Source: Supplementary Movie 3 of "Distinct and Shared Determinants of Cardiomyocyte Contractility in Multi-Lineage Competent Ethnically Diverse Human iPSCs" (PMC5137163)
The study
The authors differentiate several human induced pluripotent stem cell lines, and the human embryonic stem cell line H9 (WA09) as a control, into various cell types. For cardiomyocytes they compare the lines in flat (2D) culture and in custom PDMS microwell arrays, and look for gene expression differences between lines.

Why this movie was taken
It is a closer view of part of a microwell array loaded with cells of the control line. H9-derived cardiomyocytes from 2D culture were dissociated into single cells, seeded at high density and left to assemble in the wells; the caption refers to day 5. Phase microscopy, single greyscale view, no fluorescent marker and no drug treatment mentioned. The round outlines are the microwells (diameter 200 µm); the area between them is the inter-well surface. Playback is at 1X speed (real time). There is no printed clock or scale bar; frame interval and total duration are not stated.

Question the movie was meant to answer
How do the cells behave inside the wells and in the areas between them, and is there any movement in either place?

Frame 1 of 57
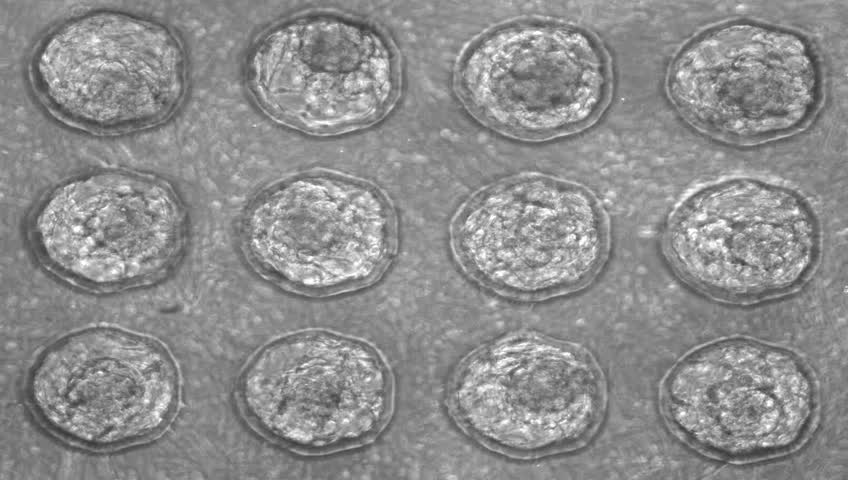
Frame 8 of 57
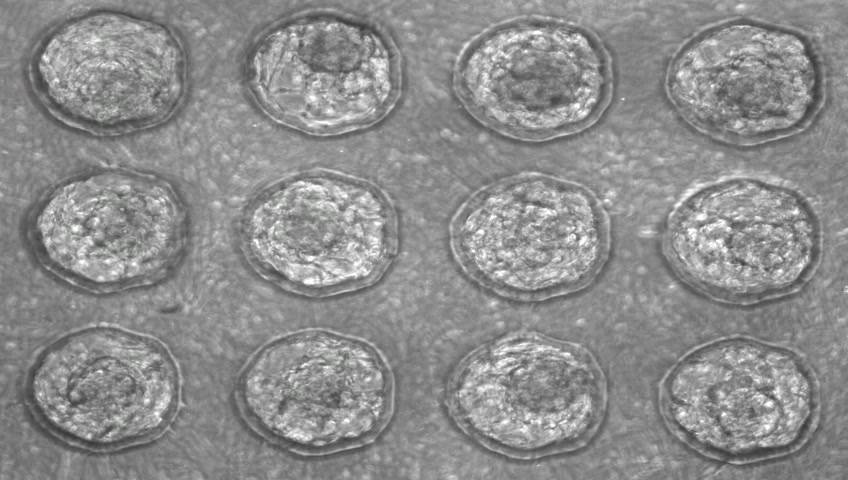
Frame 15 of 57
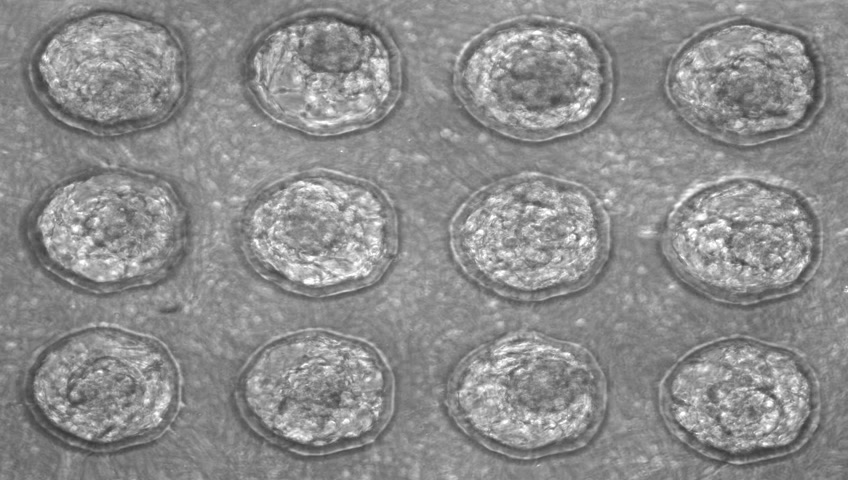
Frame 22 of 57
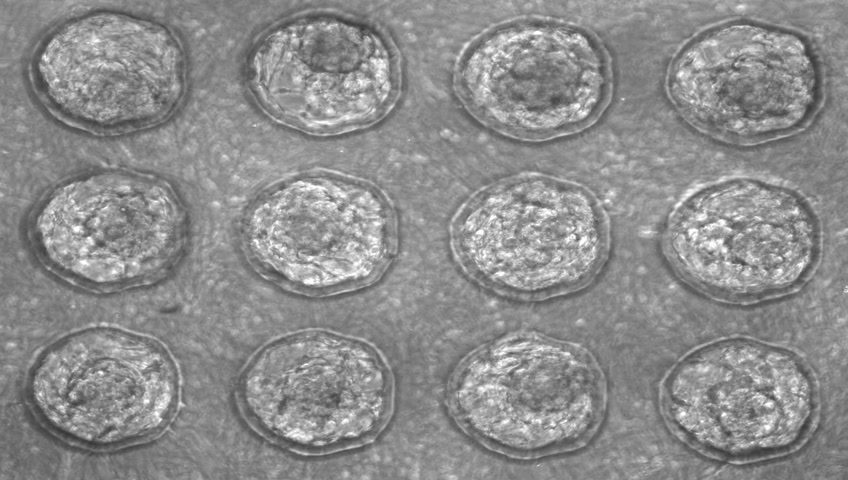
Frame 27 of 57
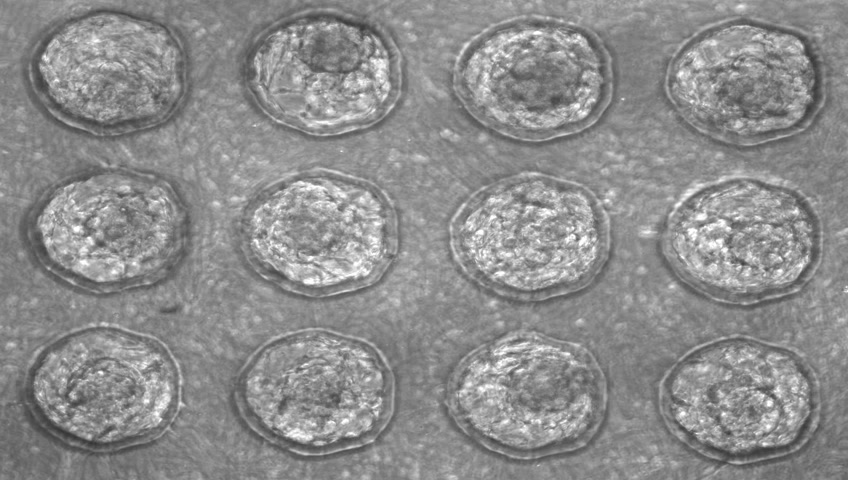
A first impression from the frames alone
The wells form two loosely linked beating groups that take turns. Seen in the frames: the first two columns and the fourth-column side share some beats (5, 10, 22, 31, 45-46), but each also beats alone (first two columns at 14, 18, 51, 53; fourth side at 16, 24 and 33-43). Established knowledge: weakly coupled pacemaker regions can capture each other intermittently. Inference: the group border does not follow single wells, so a sheet or bridges outside the wells probably set the coupling. The background describes wells as separate units and does not predict regional groups. A fixed conduction delay combined with sparse sampling could mimic part of the pattern.

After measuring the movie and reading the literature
Heart-cell wells beat in partly linked neighbourhoods
In one 12-well view of microwells filled with human heart cells, neighbouring wells beat together in patches; 5 of 16 bursts of movement involved every well and 11 of 16 involved only some, so these wells did not behave as separate units.

What joins these wells cannot be tested here: there is no voltage or calcium signal, no fast imaging, no cut and no blocker. What can be seen is when each well moves, and the wells do not beat as separate units.

Between frames 5 and 54 there are 16 windows of movement. All 12 wells take part in 5, although two of those merge several beats. The other 11 involve only some wells, and in 6 of 16 one side is completely still. Columns 1-2 against 3-4 is the best of all 462 equal splits, and three left wells are almost one unit. Drift and repeated frames do not explain this.

The first reader's two groups are real but too tidy. Column 3 joins 9 of the 11 incomplete windows, following left or right. Left beats fade in the lower wells, and the lower right well sometimes moves alone. The link between far left and far right is weak: above chance over the whole movie (p=0.018) but not in the second half by one of two measures (p=0.27). There is no regular turn-taking.

A wider movie repeats the neighbourhoods: 29 of 39 usable neighbour pairs correlate above 0.3, though 25 of its 60 wells were unusable and its right half is poorer. Flat culture moves nearly together, with an exception.

The best reading, at about 65%, is several pacemaker areas joined by weak, uneven conduction. One left beat is seen arriving a frame late in the top right well and going no further. The paper draws unwashed arrays as wells under a continuous cell layer. But that layer is not seen conducting: 245 of 250 random patches between wells follow neither side, and no contracting bridge crosses the border. Only two patches outside wells contract, each with its nearest well.

Slow sampling is the chief rival. Many contractions fill one frame, and flat culture shows strobe-like alternation. A single rhythm with fixed delay fits few simulated runs, 38 of 52,612 and 45 of 46,961, but about 4% of those with the right share of lone beats, so it is unlikely, not excluded.

Figures 3, 4 and 5 and the supplement give no timing between wells. The nearest paper opened, PMC3123623, shows cardiomyocytes joined by a fibroblast losing and regaining synchrony. What is left as new is the setting. For this preparation, wells should not be assumed to be independent samples.

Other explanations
1. ONE RHYTHM WITH FIXED DELAY, MADE PATCHY BY SLOW SAMPLING: about 12% for the whole pattern; it probably hides some beats anyway.
For: Movie 1 moves only on every second frame, in bursts recurring about every 15 frames, which looks like strobing. The right run 31-43 has an exact two-frame spacing, where a short left beat could be missed each time.
Against: left beats last about 1.6 sampled frames, some three. Simulations with random rhythm matched lone fractions and left-beat length in 38 of 52,612 runs (38 of the 887 that matched the lone fractions). With an exact two-frame run and shortening of fast beats added, 45 of 46,961 (45 of 1,043). Both depend on chosen ranges, and about 4% of runs with the right lone fractions still fit, so it is not excluded. Timing of r3c1 against r3c4 changes between two beats, 5-6 and 45-46; only two beats, and onset within a frame is unresolved.

2. LEFT AND RIGHT EFFECTIVELY UNLINKED, NEIGHBOURS LINKED LOCALLY: about 10%.
For: the weak and partly non-significant left-right correlation.
Against: column 3 correlates with both sides, 0.68 and 0.70, and 5 of 16 windows include every well.

3. MECHANICAL COUPLING as main link: about 10%.
For: pairs of spheroids synchronise through a shared movable surface (PMC8313529).
Against: most of the surface between wells is still. No stiffness or force test is possible here.

4. ALL 12 WELLS INDEPENDENT: under 2%. Against: r=0.99-1.00 among three wells, and Movie 2 against shuffling.

5. STAGE VIBRATION, FOCUS OR SPLICED FRAMES: under 2%.

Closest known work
NEAREST: PMC3123623 (passages opened). Mouse cardiomyocytes joined through a fibroblast synchronise with a delay, then lose and regain synchrony, asynchronous spells lasting under 30 beats. Same: intermittent coupling through a weak link. Differs: known bridge cells and electrical recording on a minimal chip.
- PMC4452796 (passages opened): on PDMS, neonatal rat sheets show more start sites that take over in turn and a less stable rhythm than on glass. Differs: flat sheets with calcium mapping.
- PMC8313529 (passages opened): two human spheroids synchronise through a shared movable surface, irregularly and with arrests. Differs: mechanical link under compression.
- PMC4710702 (passages opened): regional calcium synchrony inside clusters. Differs: not between wells.
- PMC8178324 (not opened; opening of abstract only): common rhythm in clusters, including hES-derived.
LEFT AS NEW: only the setting, namely spatial neighbourhoods of wells with a boundary column following either side, in one 12-well view, with the neighbourhoods (not the lone-beat pattern) repeated in one wider movie.

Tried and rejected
- Running-median trace: false values at frames 1-4 and 55-57; replaced, and event counts now use frames 5-54 only.
- Left-right correlation as strong proof of coupling: weakened by the split-half test.
- Three contracting patches outside wells: reduced to two; the third is on a well rim.
- A moving band across the surface: also present in the r3c4-only map, looks like slow drift.
- Constant lag of 1-4 frames: none beats lag 0, r=0.35. Movie 2 travelling wave: no clean fit.
- Reversal of the leading side: only suggestive, two beats.
- Fast imaging, cutting or a blocker: cannot be run on these files.
- Beat rate in Hz: not given, frame interval unstated.

